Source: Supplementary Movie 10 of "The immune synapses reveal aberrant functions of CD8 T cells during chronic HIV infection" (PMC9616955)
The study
The authors place human CD8 T cells from blood of people with or without HIV on glass-supported planar lipid bilayers that mimic a target cell surface. The bilayers carry anti-CD3 antibody, which engages the T-cell receptor complex, and ICAM-1, the ligand of the integrin LFA-1. They compare the contact interfaces the cells form and how the cells degranulate there.

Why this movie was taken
It is one of a set showing degranulation at different kinds of interface. It shows one cell, the same as in Supplementary Movie 9, with the anti-CD3 channel left out. Blue: Cy5-labelled ICAM-1 in the bilayer, by wide-field fluorescence. Red: soluble Alexa Fluor 568 anti-CD107a Fab, by TIRF, marking CD107a exposed at the cell surface when granules fuse. Single panel; cells settled for about 2 min, then one image per minute; 29 frames. No clock or scale bar is printed. The cell's donor and subset are not clearly stated; the text cites this movie when discussing naive cells from people with HIV.

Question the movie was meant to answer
Where and when does CD107a signal appear at the contact, relative to ICAM-1?

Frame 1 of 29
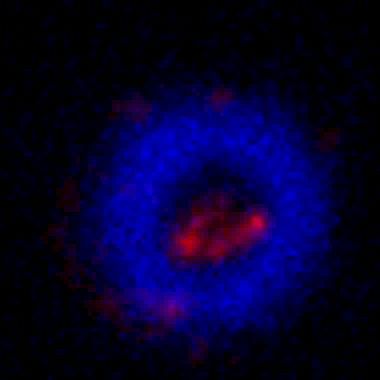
This CD8 T cell has already built a ring-shaped adhesive contact and exposed CD107a inside it, only about two minutes after settling. The bilayer stands in for a target cell: anti-CD3 triggers the T-cell receptor complex, while mobile ICAM-1 is gathered by LFA-1 on the T cell. In other work on cytotoxic T cells, actin flow sorts these into a receptor-rich centre and an LFA-1 ring, the centrosome moves to the contact, and lytic granules are delivered inside the ring. Fusion puts CD107a, a lysosomal membrane protein, on the cell surface, where the Fab can bind it.

Here ICAM-1 forms a broad, closed ring around a depleted centre, so the peripheral integrin zone is established; the anti-CD3 expected in that centre is not shown. CD107a fills only part of the central zone, off to one side, with two bright foci joined by weaker signal, suggesting more than one fusion site or spread after fusion. Fainter patches lie at the ring's outer edge and one overlaps the ring; these could be peripheral release, CD107a already on the surface, or nonspecific Fab. The coming frames test whether CD107a continues to appear in the centre and whether the ring holds. If this is a naive cell, such early exposure is notable, since naive cells usually carry few lytic granules.

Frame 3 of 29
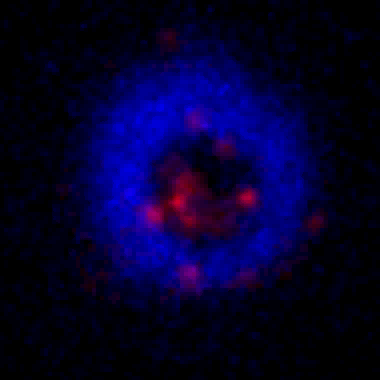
The T cell keeps its integrin ring closed while surface CD107a redistributes from one off-centre patch into separate foci, some now at the border of the ICAM-1 zone. A minute after the first image, CD107a appears at the inner edge of the ring, in a part of the centre that had been empty; by now two foci lie there, one overlapping ICAM-1. Another brightens on the ring's inner edge beside the original cluster. The total CD107a in the centre does not rise meanwhile and ends slightly lower, so exposed CD107a moving sideways could account for the new foci; any new granule fusion must be balanced by loss, perhaps endocytosis. The focus on the opposite inner edge stays through all three images, so at least some exposed CD107a remains clustered, while weaker signal between foci fades.

The ring and centre also shift together by about a tenth of the contact's width, either because the cell creeps or because the stage drifts; nothing in the bilayer tells which. The faint outer patches change position every minute, so they are not fixed release sites. CD107a is therefore concentrated in, but not confined to, the ICAM-1-poor centre.

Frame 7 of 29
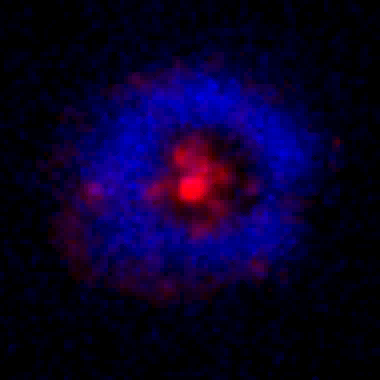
The T cell keeps exposing CD107a within the ICAM-1-poor centre, and its surface pool there about doubles over four minutes, in bursts rather than steadily. A bright focus arises in the original off-centre cluster within a minute of the last frame and lasts another minute. It then gives way to a weaker chain of foci, before a larger, brighter focus appears in the current frame; most of the gain comes with these two bright foci. This fits repeated granule fusion at a favoured site, with spread or uptake between, since moving already exposed CD107a within the centre would not raise its total. The long-lived focus at the opposite inner edge has now almost gone, so it was not permanent.

The integrin ring stays closed around a centre of nearly unchanged size, but ICAM-1 is more diffuse on one flank, so the outer contact is remodelling. The whole contact shifts by about another tenth of its width, then settles. Outside the ring, weak CD107a has formed an arc that persists on one side, refining my earlier view of only shifting patches. This probably marks surface CD107a in a thin membrane margin beyond the ring, though peripheral fusion remains possible.

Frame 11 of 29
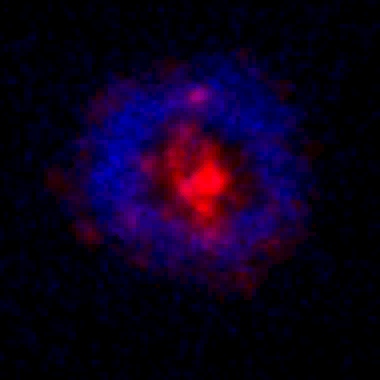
The T cell is now gathering exposed CD107a into one dominant central cluster, still enclosed by its integrin ring. A bright focus is present in every image over these four minutes, though it shifts across the centre between the first and second, and it enlarges most clearly by the third minute before becoming irregular with a lobe toward the ring. My emphasis on brief bursts therefore needs adjusting. The central pool rises by about 40% early, which repeated fusion at a favoured site would supply, then levels off, so the later growth of the cluster could be gathering of exposed CD107a. A second focus at the inner edge of the ring brightens within a minute, weakens, and is no longer separate by the end; it may have joined the main cluster, as inward actin flow could produce, or been dispersed or internalised.

Total ICAM-1 in the ring falls by about a third and is patchier by the end, suggesting weaker LFA-1 engagement, although bleaching could contribute. A small CD107a focus has just appeared over the ring, so exposure is not strictly central. For two minutes weak CD107a rims most of the ring, but haze over the whole bilayer in both signals then makes faint margins unreliable. By now the outer arc has broken into shifting patches, more consistent with a moving membrane margin than a fixed release zone.

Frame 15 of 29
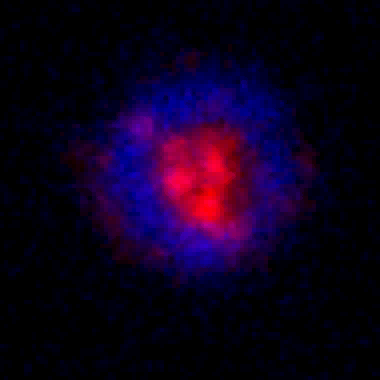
The T cell now spreads its exposed CD107a across most of the ICAM-1-poor centre instead of holding it in one dominant cluster. The cluster stays bright for two more minutes while it stretches along the centre, then splits over the next minute as a second focus strengthens on the opposite side. By the current frame three foci sit in a raised, nearly continuous background. Diffusion of CD107a away from old fusion sites would produce that background, and fusion at new sites probably adds to it, since the second focus grows where signal had been weak. Cortical flow splitting the existing pool could also contribute.

The integrin ring remains closed and ICAM-1 has not dimmed further, which weakens my suggestion that LFA-1 engagement was declining. CD107a foci over or beyond the ring change place each minute, and one patch outside it lasts a single image, so only the centre accumulates CD107a lastingly.

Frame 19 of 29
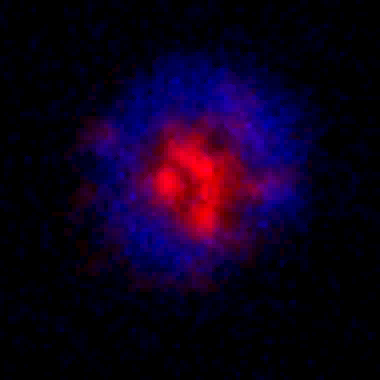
The T cell keeps its exposed CD107a concentrated in the ICAM-1-poor centre, but this pool is reworked every minute. The three foci of the last note do not simply persist: one dominates after a minute while the other two weaken, the lower one is strong again a minute later, and the third returns only after that. By now two foci have joined into a curved band beside a CD107a-poor gap, with the third still separate on its far side. Renewed fusion near earlier sites would explain the returns, with spread filling in between; cortical flow or brief lifting of the membrane out of the TIRF layer could also contribute. The gap may be membrane where granules are not docking, but this movie cannot show that.

A minute ago, small CD107a foci appeared over and outside the integrin ring, with a streak reaching into it from the centre. Most are gone now, so the periphery still does not retain CD107a. ICAM-1 still encloses the centre, though patchily.

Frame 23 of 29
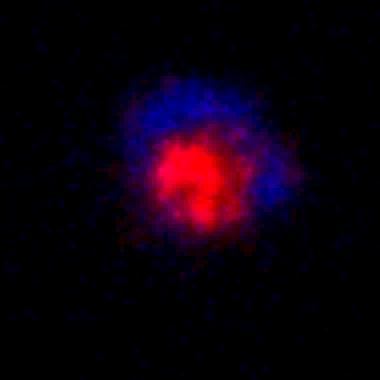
The T cell is now losing adhesion: its integrin ring shrinks and thins strongly on one side while exposed CD107a is packed more tightly in the centre. The ring still encloses the centre two minutes ago, then narrows, and in the current frame ICAM-1 is mainly a crescent, with about a quarter of its peak signal left along the opposite flank. Total ICAM-1 in the contact has halved within these two minutes, after about ten nearly steady ones. Gradual bleaching fits neither that speed nor the one-sidedness, so LFA-1 engagement has probably fallen, reviving the decline I had discounted; the bilayer beyond the cell dims too, so an illumination change may exaggerate it. The faint outer CD107a margin, which briefly reached furthest out early in this interval, has drawn inward too, suggesting that the whole contact is contracting. In other T cells, loss of ring symmetry can precede migration (PMC7049817), but this centre has barely moved.

CD107a foci merge, separate again, then join over the last two minutes into a broad, bright curved cluster. The central total is nearly unchanged, so contraction crowding existing CD107a explains this at least as well as further fusion, although the brightest spots are clipped and could hide a small gain. The weakened flank could let released contents escape sideways, but a thin band of ICAM-1 remains there.

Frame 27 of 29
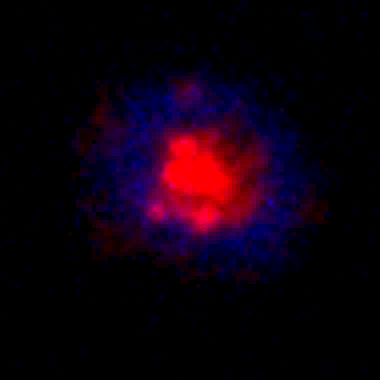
The T cell re-spreads and regains an even, though weak, ICAM-1 zone around its centre, so the crescent was a passing state and not the prelude to migration I suggested. The recovery is not a quick refilling: over the first two minutes the thin flank gains little while the bright crescent fades, which evens out the ring. Only then does ICAM-1 on that flank rise, to about twice its low level, as the band broadens around the centre. Renewed actin-driven spreading probably lets LFA-1 re-engage there, but total ICAM-1 remains well below its level before the contraction, so the adhesion regains its shape and not its strength. The faint CD107a patches marking the outer margin also lie further out again.

Central CD107a dims by about a fifth over the first two minutes, then returns to its earlier level, ending as one large cluster with a separate focus below it. ICAM-1 dims at the same low point, and so does anti-CD3 in the companion movie of this cell. A focus change or brief lifting of the membrane therefore explains the dip and return better than lost and renewed CD107a, though some fusion may still occur. A small focus at the ring's inner edge lasts one image, and another then appears across the centre: brief edge exposure continues, while the centre retains CD107a.

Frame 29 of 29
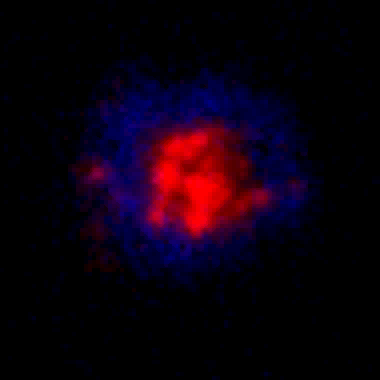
The T cell ends the recording with exposed CD107a still held inside an integrin-bounded centre, but its dominant cluster does not last. Within a minute it breaks into several foci with CD107a-poor gaps between them. By the last image, these have regrouped into a chain along one inner edge of the ring and a bright central band that takes in the focus below. The central total changes little, as it has for about ten minutes apart from the shared dip. Exposed CD107a is therefore either mostly rearranged by diffusion and cortical flow, or lost by endocytosis about as fast as fusion adds more; lifting of membrane out of the TIRF layer could also open the gaps.

ICAM-1 still encircles the centre, weakly and unevenly, so the rebuilt adhesion holds. One CD107a focus reaches into the ring, and another at the outer margin now overlaps ICAM-1. A faint CD107a speck lies well beyond the contact for a single image, perhaps shed material or free Fab.

Over about 28 minutes, CD107a is present in the ICAM-1-poor centre from the first image, grows there at least threefold, and stays concentrated there, while peripheral signal is weaker and mostly brief. This favours central degranulation, though one image per minute cannot count fusions or exclude peripheral ones.

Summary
The bilayer stands in for a target cell: anti-CD3 engages the T-cell receptor complex, LFA-1 gathers ICAM-1, and granule fusion exposes CD107a to the Fab. At the first image (0 min, about 2 min after settling), the T cell already had a closed ICAM-1 ring and CD107a in part of its depleted centre. The contact then shifted by about a fifth of its width over 5 min, by creeping or stage drift, and settled. Bright foci came and went over the first 6 min, one cluster dominated by about 10 min, and by 14 min CD107a occupied most of the centre. The central pool grew at least threefold by about 17 min and then levelled off, while its foci kept rearranging. Repeated fusion is the likely source of the growth; sideways movement of exposed CD107a or changes in membrane closeness to the bilayer could explain much of the rearrangement. ICAM-1 fell by about a third between 6 and 10 min, held steady to 20 min, then halved by 22 min as the contact contracted and the ring thinned to a crescent. By 26 min the cell had re-spread behind an even but weak ICAM-1 band, which held to 28 min.

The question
The movie answers this partly. The location of most signal is clear: CD107a concentrates in the ICAM-1-poor centre from frame 1, fills more of it by frame 15, and remains there in frames 23 and 29. The companion movie of this cell shows that anti-CD3 fills the same centre. Weaker patches over or outside the ring (frames 1, 7, 15 and 29) mostly change place within minutes, so CD107a is not exclusively central. By contrast, in a multifocal contact from the same study (Supplementary Movie 15) CD107a foci are scattered across the interface. Timing is less clear. Ring and CD107a are both present in frame 1, so their order of appearance was missed. Most growth occurs between frames 3 and 18 behind a closed ring. CD107a persists while the ring is thinned on one side (frame 23), but its total does not rise then, so the movie does not show whether release continues without a strong ring. One image per minute cannot separate new fusion from redistribution.

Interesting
First, central CD107a grew while ICAM-1 weakened, then stopped growing before the late loss of ICAM-1. The granule supply may have run low, or fusion may have come to match uptake. I am moderately sure of the plateau, because the brightest spots are clipped, and unsure of its cause. In mouse cytotoxic T cells on glass, pulling by ligand-bound LFA-1 marks sites of degranulation (PMC9184626), so release in an ICAM-1-poor centre is worth testing: a pH-sensitive granule reporter with LFA-1 blocked at different times would show whether fusion needs it.

Second, ICAM-1 halved within two minutes and thinned most on one side, then the ring regained its shape within about four minutes, but not its strength, with the centre almost in place. This could be a failed switch to migration, or normal contact breathing. I am fairly sure of the shape change and less sure of the size of the loss, since the surrounding bilayer dimmed too, although ICAM-1 in the multifocal cell did not fade over 24 images. In mouse CD4 T cells, ongoing LFA-1 binding was not needed to keep a formed synapse symmetric (PMC7049817). Fast actin imaging with interference reflection would show whether membrane lifts or LFA-1 disengages.

Third, CD107a stayed central and patchy, with gaps. Repeated local fusion, cortical barriers, or CD107a-bearing material left on the bilayer could explain this; I am unsure which. Photobleaching recovery would test CD107a mobility, and gently detaching the cell would reveal deposited material.

